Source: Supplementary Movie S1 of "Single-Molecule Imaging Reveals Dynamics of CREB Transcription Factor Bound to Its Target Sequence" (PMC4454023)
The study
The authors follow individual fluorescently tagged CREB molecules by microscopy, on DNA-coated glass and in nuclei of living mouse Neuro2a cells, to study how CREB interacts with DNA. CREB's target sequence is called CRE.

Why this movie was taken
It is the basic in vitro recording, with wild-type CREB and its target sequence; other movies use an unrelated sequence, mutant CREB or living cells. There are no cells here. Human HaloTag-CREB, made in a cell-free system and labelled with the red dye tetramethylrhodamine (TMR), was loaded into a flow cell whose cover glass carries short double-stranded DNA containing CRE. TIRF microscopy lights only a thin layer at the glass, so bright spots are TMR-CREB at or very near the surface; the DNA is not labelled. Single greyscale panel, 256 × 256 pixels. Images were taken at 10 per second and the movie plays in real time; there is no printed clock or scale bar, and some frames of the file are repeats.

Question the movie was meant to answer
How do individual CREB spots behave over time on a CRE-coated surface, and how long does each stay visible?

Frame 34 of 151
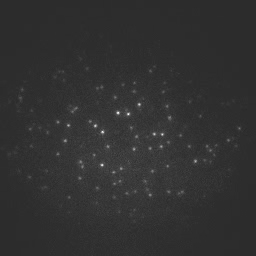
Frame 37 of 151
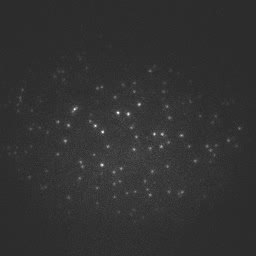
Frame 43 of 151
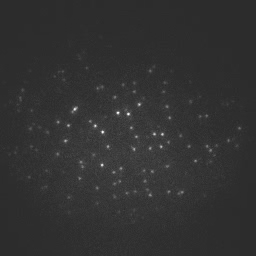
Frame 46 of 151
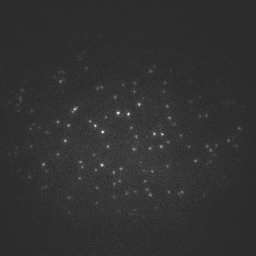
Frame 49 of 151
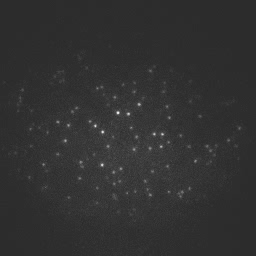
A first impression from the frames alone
The longer-staying newcomers seem to settle beside existing residents. Several longer stays begin close to an older spot: the right-hand cluster from about frame 34 and again from 131, the lasting neighbour left of the diagonal row from about frame 94, the newcomer at the top dim pair from frame 131, the roughly 1.3 s stay at the lower-right pair (frames 49 to 85), and the roughly 1 s stay beside the upper-left member of the diagonal row. The earlier test found no excess of landings near residents overall, but it did not ask whether landings near residents last longer. Inference: the glass may have DNA-rich or sticky patches that control stay length without raising the landing rate. Brief visitors also land beside residents (frames 102 and 103), the field is crowded, and these examples were picked by eye.

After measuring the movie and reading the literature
Long stays beside neighbours: weak and unproven
In a 5-second film of CREB molecules landing on DNA-coated glass, 7 of 15 newcomers that stayed at least half a second landed within 4 pixels of an already parked spot, against 17 of 126 briefer visitors, but after setting aside three doubtful events this falls to 4 of 12, which chance could give, and no cause was tested.

The question was whether CREB molecules that land and stay tend to land beside molecules already parked. What the claim most needs is missing: no DNA map, and no second movie with enough residents. The control movies have 4, 5 and 1 long arrivals.

The main movie is 51 distinct images, about 5 s, without drift or fading. About 106 spots sit through most of it, so nearly every newcomer has a close neighbour. All six examples exist. Five lie 3.9 to 8.1 px from a resident; the sixth lies 1.8 px away, too close for my counts.

I ran the proposed test with a detector checked on 6,514 planted spots, which showed no preference for long events at 2 to 4 px. Seven of 15 arrivals lasting at least 0.5 s were within 4 px of a resident, against 17 of 126 shorter ones (p=0.004). Medians were 5.1 and 8.0 px (p=0.006). The result holds across resident definitions, after correction for cut-offs (p=0.007), and without the five counted examples (6 of 10, p=0.001).

Other measurements go the other way. The median difference is absent at a 0.3 s cut-off, and nothing is left beyond 4 px or in a rank correlation. Three of the seven close events are doubtful: a possible shift of a fading spot, a very bright blob between two residents, and a dim flickering site. Without them 4 of 12 remain (p=0.088; median p=0.047). Unnamed clean events give 3 of 7 (p=0.066). These exclusions came after looking. Five other long stays in the reversed movie give 1 of 5 (p=0.49).

If fixed patches held CREB longer, the residents should be grouped. They form 25 pairs at 4 to 8 px against 28.8 expected. A planted control shows this test would usually catch tenfold patches of 6 to 8 px radius, but usually miss fivefold or 4 px patches. So strong wide patches are unlikely and weak or small ones remain open.

The source paper makes no spatial analysis on glass; its nearest result is nuclear hot points of long stays (Fig. 4e). Uneven DNA on coated glass is known from PMC11533166.

Seen: a nominal association in one movie. Untested: any cause. Inferred, about 55%: chance plus unclean events in a crowded field. The authors' full 120 s recordings and a labelled DNA channel would decide it.

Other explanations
1. Fixed DNA-rich or sticky patches lengthening stays (about 17%). For: the label shuffle. Against: residents, the longest stays, should then be grouped. Pairs at 4-8 px are 25 against 28.8 expected (upper 95% limit 38), and resident spacing is 8.5 px against 8.0 px from short arrivals to residents. New positive control: the test finds 10-fold patches of 6-8 px radius 88-97% of the time, but 5-fold patches or 4 px patches only 12-40%. So strong wide patches are unlikely; weak or small ones are not excluded.
2. Resident photophysics or movement read as new neighbours (about 15% as main cause). For: at least one possible case; the signal sits at 2-4 px. Against: the neighbours of (66,196) and (135,86) are steady across the arrival; that of (86,122) only dips from 24.1 to 19.7.
3. CREB-CREB recruitment or attraction by a resident (about 8%). For: short range. Against: 4 px is roughly 0.8 um by the Fig. 2 scale bar (inferred), far beyond a 19-nt duplex; all landings within 4 px are 12% against 11% expected.
4. Detection bias at 2-4 px (about 5%): not supported by planted spots. Below 2 px it is untested.

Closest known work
PMC4454023 (source, opened): long CREB stays accumulate at and around nuclear hot points (Fig. 4e). Same: spatial grouping of long stays. Differs: cells, repeat visits over 120 s, no test of stay length against distance to bound molecules.
PMC11533166 (opened in passages): DNA-PAINT and nearest-neighbour statistics show uneven DNA-binder density on coated glass. Same: patchy DNA as a concept and a random-placement test. Differs: another coating; passages read concern binder density and placement, not stay length.
PMC11261557 (opened in passages): nonspecific binding and passivation; nothing on neighbour-dependent stays in the passages read.
Left as new: only the stay-length-versus-resident-distance question on glass, which is unproven here. Nine searches showed no title or opening on it.

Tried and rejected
Two earlier detectors were rejected: one returned sites already occupied, the other made false long arrivals from negative baselines after neighbours vanished. The second already gave a similar result at 0.5 s (p=0.004) and none at 0.3 or 0.8 s (p=0.37, 0.23). Illumination-stratified shuffles agreed. Power with 15 long arrivals: planted odds of 2, 3, 5 found 27%, 55%, 87% of the time. Resident clustering test checked with planted clusters and patches. Sign-inverted peak counting was uninformative because real departures contribute. 'Not real' is a judgement that the effect is not established, not proof of absence.

